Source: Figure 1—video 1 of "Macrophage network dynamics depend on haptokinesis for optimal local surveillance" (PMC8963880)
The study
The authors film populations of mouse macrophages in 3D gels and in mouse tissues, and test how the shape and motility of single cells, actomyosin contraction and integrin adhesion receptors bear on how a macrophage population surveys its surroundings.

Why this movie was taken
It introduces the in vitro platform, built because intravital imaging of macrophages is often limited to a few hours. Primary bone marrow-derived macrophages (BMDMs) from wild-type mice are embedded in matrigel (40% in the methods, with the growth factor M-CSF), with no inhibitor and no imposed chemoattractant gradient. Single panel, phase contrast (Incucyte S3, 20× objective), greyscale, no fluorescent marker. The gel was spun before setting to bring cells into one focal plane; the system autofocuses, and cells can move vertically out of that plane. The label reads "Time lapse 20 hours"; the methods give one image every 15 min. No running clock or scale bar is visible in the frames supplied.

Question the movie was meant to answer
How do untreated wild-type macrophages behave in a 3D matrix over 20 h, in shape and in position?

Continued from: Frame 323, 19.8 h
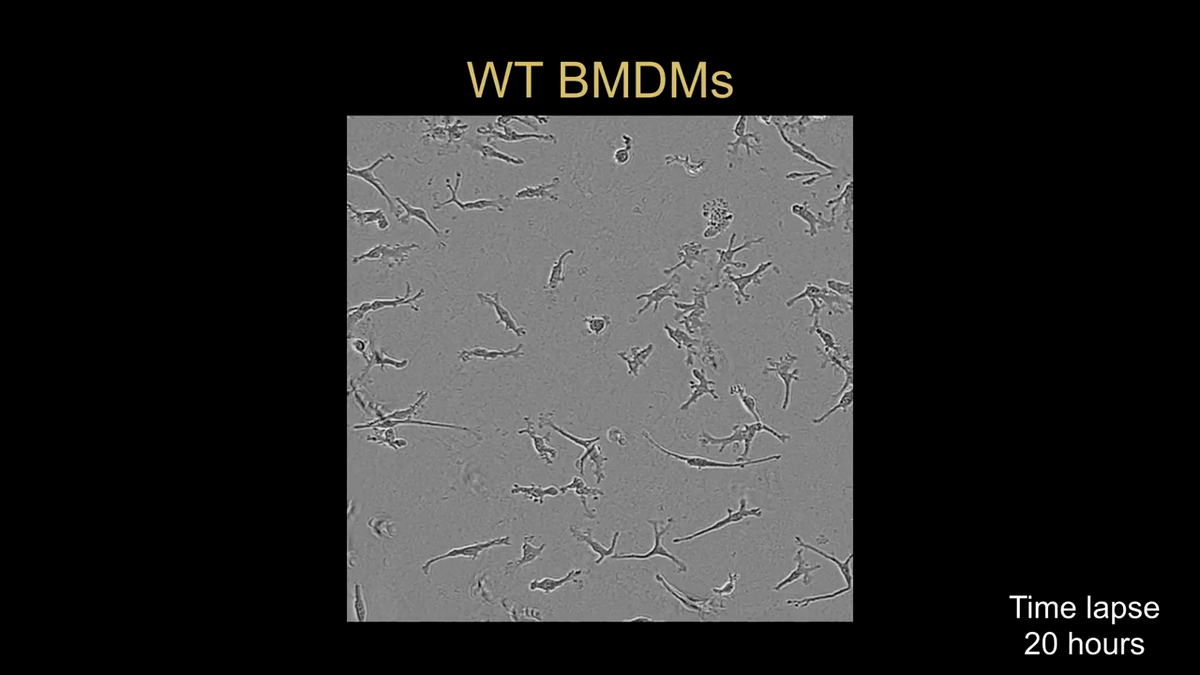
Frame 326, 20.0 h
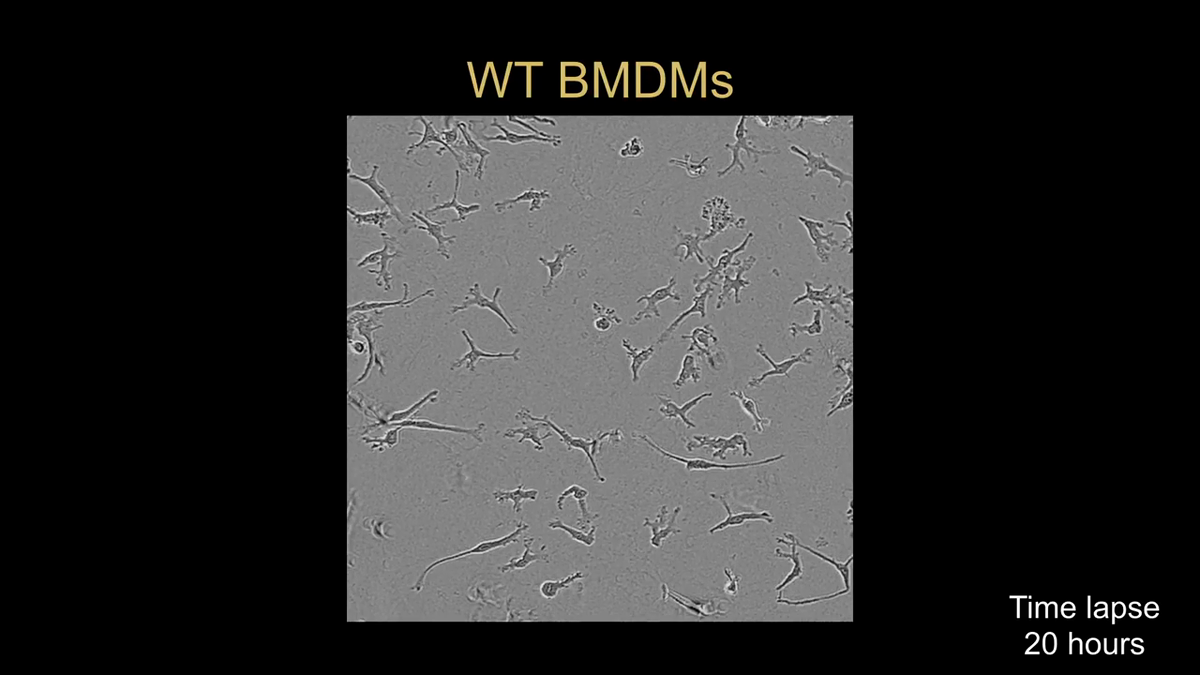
The macrophages finish as they began, turning grip into reach and occasionally travel. Below centre, the spindle that had advanced both ends has drawn in its rear by 20.0 h and stands three-armed near its front, as expected if rear adhesions failed under myosin tension and actin then rebuilt protrusions. A lower-left spindle lengthens at both ends instead. The crossing pair right of centre separates, one cell becoming compact and knobbly, while the long horizontal spindle beside it still holds both ends and the left-edge spindle keeps its reach.

In the central cluster, compact cells give way to an oblique spindle and separate armed cells, so contacts stay brief. The granular patch remains in place, touched by a star-shaped neighbour, without visible uptake.

The round cell near the centre gives no clear round pair: a smooth round body sits against a knobbly, armed one. One cell protruding again, as this one has done before, or a neighbour making contact fits best; daughters spreading unequally cannot be excluded.

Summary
Macrophages in this gel probe by pushing out arms, holding some and retracting others. Actin polymerisation, integrin grip and myosin II contraction probably drive this, though none is labelled here. At 0.0 h the population already mixed spindles, armed cells and compact or round cells, and individuals changed between these forms within about an hour. Elongation often extended reach without travel: one cell below centre, three-armed at first and later a spindle, then arched, then a spindle again, appears to be the same cell throughout. Its body stayed within about a fifth of its final length from about 6 h to 20.0 h while its arms advanced and withdrew, though crowding at about 5.4, 10 and 12–13 h makes its identity less than certain. Travel came in steps, when one end held and the other let go (about 5.2–5.6 h, 13.8–14.2 h and 15.4–16.6 h). Several divisions appeared, clearest by 1.1, 1.8, 3.7, 5.6 and 8.3 h, with daughters respreading at different times. Roundness had other causes too: an isolated sphere spread only at 8.6–8.8 h, and other cells rounded for hours and re-extended arms without giving a pair. Clusters, chains and crossings formed and dissolved repeatedly. By 20.0 h the cells were still scattered and probing, with fewer small round cells than at 0.0 h.

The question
Untreated macrophages keep changing shape, mostly as elongated or many-armed cells, while repositioning slowly and intermittently, with no obvious shared direction or lasting aggregate. The movie answers this clearly for shape and partly for position. The 0.0, 9.3, 13.2, 16.6 and 20.0 h frames show mixed shapes and scattered cells throughout; 15.4–16.6 h shows stepwise travel, and 6.4–20.0 h shows one cell holding its base. Speeds, net displacement and the migrating fraction need tracking of many cells, which is hard because cells touch, divide and leave the focal plane. The mechanism is not tested here: integrin- and myosin-dependence remain inferences without the inhibitor or knockout comparisons.

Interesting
1. Small, round macrophages fall from roughly one in six outlined objects in the first two hours to about one in twenty in the last two. They may be adapting to or remodelling the gel, or recovering from embedding. Moderately sure, because cells that touch more often are also outlined together, and a looser count without a size limit fell only slightly. Score shape cell by cell over time, and compare fresh gel with gel previously occupied and then cleared of cells.

2. A granular mass in the upper right is present from about 11 h, if it is one object, and to 20.0 h, touched by macrophages without visible uptake. It shifts between compact and flat, and armed shapes appear at its place, which leans toward a ruffled living cell, but a dying cell lacking "eat-me" signals, or debris moved by neighbours, remains possible. Add a viability dye, annexin V and a pH-sensitive uptake label, with confocal stacks.

3. Macrophages re-extend arms to nearly the same place, as near the upper left at 13.0–13.2 h and, less exactly, at the left edge late on. Altered matrix or a persistent internal polarity could guide them; low confidence. Image labelled laminin with an actin reporter, and test whether protease inhibitors abolish the repeats.

